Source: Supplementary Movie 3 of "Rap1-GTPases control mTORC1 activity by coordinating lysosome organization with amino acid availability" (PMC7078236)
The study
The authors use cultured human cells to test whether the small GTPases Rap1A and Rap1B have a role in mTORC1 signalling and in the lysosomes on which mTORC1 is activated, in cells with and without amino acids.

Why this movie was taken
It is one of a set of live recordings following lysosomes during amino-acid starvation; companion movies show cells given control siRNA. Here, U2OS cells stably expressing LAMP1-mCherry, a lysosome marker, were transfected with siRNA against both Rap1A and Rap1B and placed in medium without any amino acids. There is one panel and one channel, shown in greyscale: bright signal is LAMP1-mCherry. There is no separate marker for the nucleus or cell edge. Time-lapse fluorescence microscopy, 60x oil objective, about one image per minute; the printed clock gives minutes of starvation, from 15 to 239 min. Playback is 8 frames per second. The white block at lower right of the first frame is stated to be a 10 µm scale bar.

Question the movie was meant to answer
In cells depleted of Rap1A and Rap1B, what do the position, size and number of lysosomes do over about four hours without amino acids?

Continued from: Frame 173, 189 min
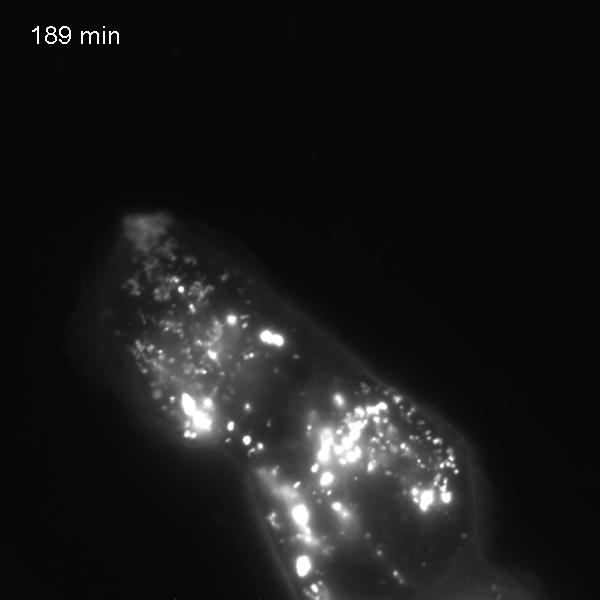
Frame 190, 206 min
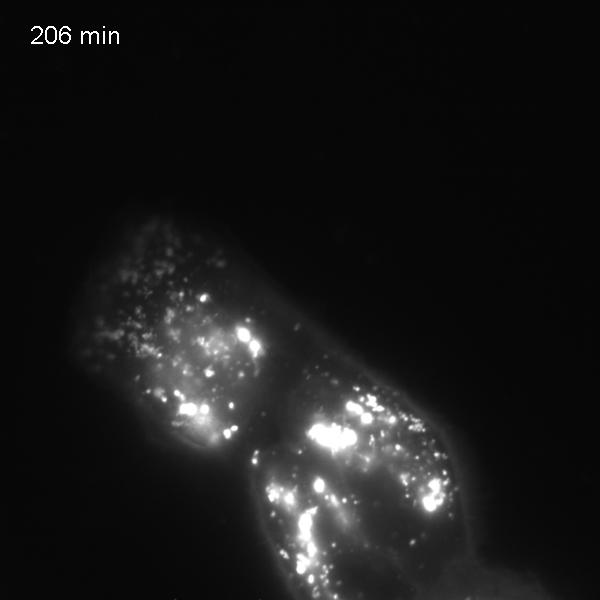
The lower right cell now re-forms the cluster it dismantled by 189 min. Its round lysosomes spread into an arch at 192-195 min, collect into two groups by 197 min, and draw together into one dense, elongated mass by 206 min. Dynein-driven movement plus tethering would probably do this; saturation hides any fusion. One round lysosome detaches by 197 min and stays below, while small ones still line the outer margin, so packing remains selective.

The juxtanuclear pair compacts into one lobed body at 192-200 min, stretches at 203 min, then resolves into two bodies displaced toward the upper cell's interior. Its reappearance as a pair again favours docking over complete fusion. That cell's outer flank regains dim small lysosomes, clearest from 200 min, so the clearing I noted at 179 min did not last; outward transport, flattening or refocusing could explain it. Its lower cluster loosens into smaller bodies and haze. Lysosomes still show no cell-wide perinuclear collapse.

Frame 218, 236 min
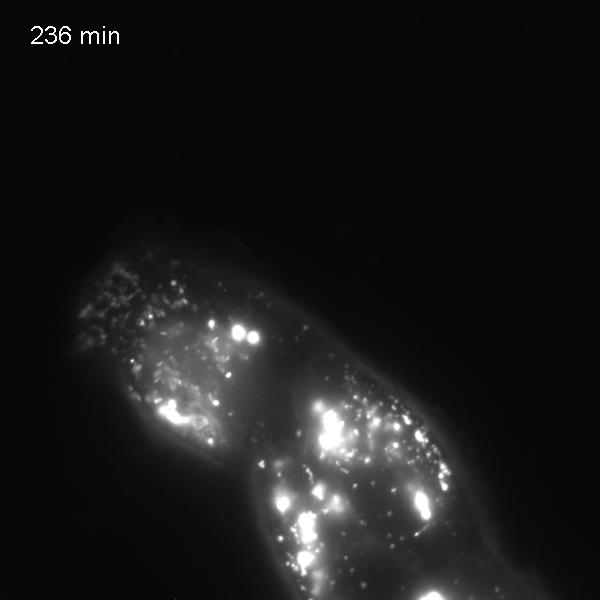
The lower right cell splits its dense cluster again, then rebuilds it. The mass lies as a slanting bar at 215 min, divides into two groups by 222 min, and is packed as a column beside the probable nucleus at 236 min. Dynein pull and renewed tethering would probably do this. Small lysosomes still line its outer margin, some now brighter, while the margin spreads outward toward the lower edge of the field, where a bright body, perhaps a neighbouring cell's, has appeared.

The juxtanuclear pair parts by 211 min, lies farthest apart at about 215-222 min, and closes at 232 min, remaining two distinct round bodies at 236 min, so docking remains reversible. The upper cell's far end changes shape: its tip draws in while an outer corner extends, and many more small lysosomes become resolvable on that outer flank, reaching the corner by 236 min. Outward transport, cytoplasmic flow with the moving margin, or refocusing could explain this, but it is not a gathering. A faint ring at its lower end could be a swollen endolysosome. Nearly four hours into starvation, lysosomes still cluster locally while keeping a peripheral population.

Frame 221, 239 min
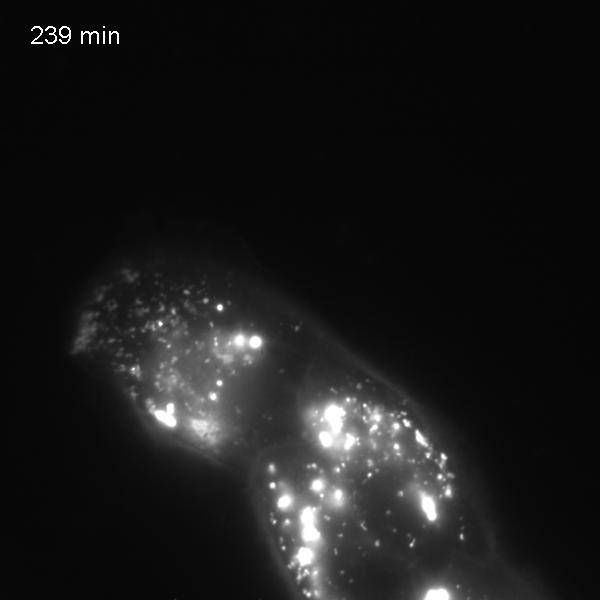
The lower right cell opens its packed lysosome column once more: it stays dense until 238 min, with a smaller group already beside it, and within a minute three bright bodies lie apart, so loss of tethering or opposed motor pull probably released docked members, though fission cannot be excluded. In the upper cell, two small lysosomes near the probable nucleus roughly halve their separation, mostly at 237-238 min. The juxtanuclear bodies nearly touch at 237 min but stay distinct, and the inner one then dims, probably leaving focus. At the far end, small lysosomes pack against the outer corner of the cell by 238-239 min, so even now some accumulate at the edge. The faint ring lingers to about 238 min, then blurs into haze, leaving swelling unproven.

After almost four hours without amino acids, these cells retain large clusters and many peripheral lysosomes, with no sustained perinuclear collapse or obvious loss of lysosomes. The companion control cells behave differently: their lysosomes contract toward the nuclear region and far fewer stay separately resolvable. That fits Rap1 helping to restrict lysosome distribution and abundance during starvation, although few cells are compared and knockdown is not shown here. Overlap and saturation prevent exact sizes and numbers.

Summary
Lysosomes digest cargo and serve as the membrane on which amino acids activate mTORC1. Dynein and kinesin set their position, and in many cultured cells starvation tips this balance inward; HeLa cells, for example, cluster lysosomes near the nucleus when deprived of serum and amino acids [PMC4893818]. In these Rap1A/B siRNA-treated cells, LAMP1-mCherry shows lysosomes gathering and dispersing locally for nearly four hours. At 15 min, large bright bodies or clusters coexist with scattered small lysosomes. Clusters form by 47 min, then partly loosen by 60 min. The lower right cell opens its main cluster at 79-84 min, dismantles another by 189 min, repacks it by 206 min and opens it again at 239 min. Beside the upper probable nucleus, two large lysosomes are probably joined by a third at 139 min; the remaining pair parts at 161 min, rejoins by 165 min, separates around 211-231 min and closes at 232 min, behaving mostly like docked organelles. The upper cell's far end becomes richer in dim small lysosomes, clearly by 144 min and still at 239 min. Motors and reversible tethering probably drive these cycles, with cell-shape and focus changes contributing.

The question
The movie answers this for position, and partly for number and size. For position, compare 15, 84, 144, 162 and 239 min: lysosomes gather locally, some beside the nuclei, but their overall spread does not shrink and many small ones stay near the margins. For number, about 250 lysosomes or clusters are resolvable at the start and about 260 at the end, so no net loss is evident, though overlap and focus prevent a true count. For size, large bodies and small lysosomes coexist throughout, but saturation hides whether large patches are single organelles, so enlargement is unproven.

The control siRNA recordings look different. In two cells followed to 217 min, resolvable lysosomes fall by roughly 60% as they pack toward the nuclear region; in a second recording they fall by roughly 40% by about 145 min and their spread narrows by about a third. Packing itself lowers such counts, so this shows gathering more surely than loss. The contrast fits Rap1 helping starved cells to gather and limit their lysosomes. It rests on few cells that already differed at 15 min, without knockdown checks or rescue in the movies.

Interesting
1. Large juxtanuclear lysosomes repeatedly meet and part (139-239 min), suggesting reversible tethering or brief "kiss-and-run" fusion, which is known in the late endocytic pathway [PMC8186482, PMC5026700]. I am fairly confident of the contacts, but not that identities persist. Faster volumetric imaging with photoactivated LAMP1 and a transferable luminal dye would separate docking from content exchange.

2. The upper cell's far end roughly doubles its resolvable dim small lysosomes between 15 and 144 min and keeps many at 239 min, after a partial clearing of its outer flank at 173-179 min. This could mean outward transport, fission or lysosome formation, possibly lysosome re-formation after autophagy. Confidence is low, because flattening or refocusing could reveal existing lysosomes. Three-dimensional tracking with a membrane marker, plus kinesin or PIKfyve inhibition, would help.

3. The lower right cell's outer edge retracts and spreads (15, 84, 144, 162 min). Since Rap1 is known to promote integrin activation [PMC8813058], altered adhesion might influence lysosome position indirectly. The edge movement is clear, but this link is speculative. Micropatterned cells of fixed shape, with control siRNA and siRNA-resistant Rap1 rescue, would test it.

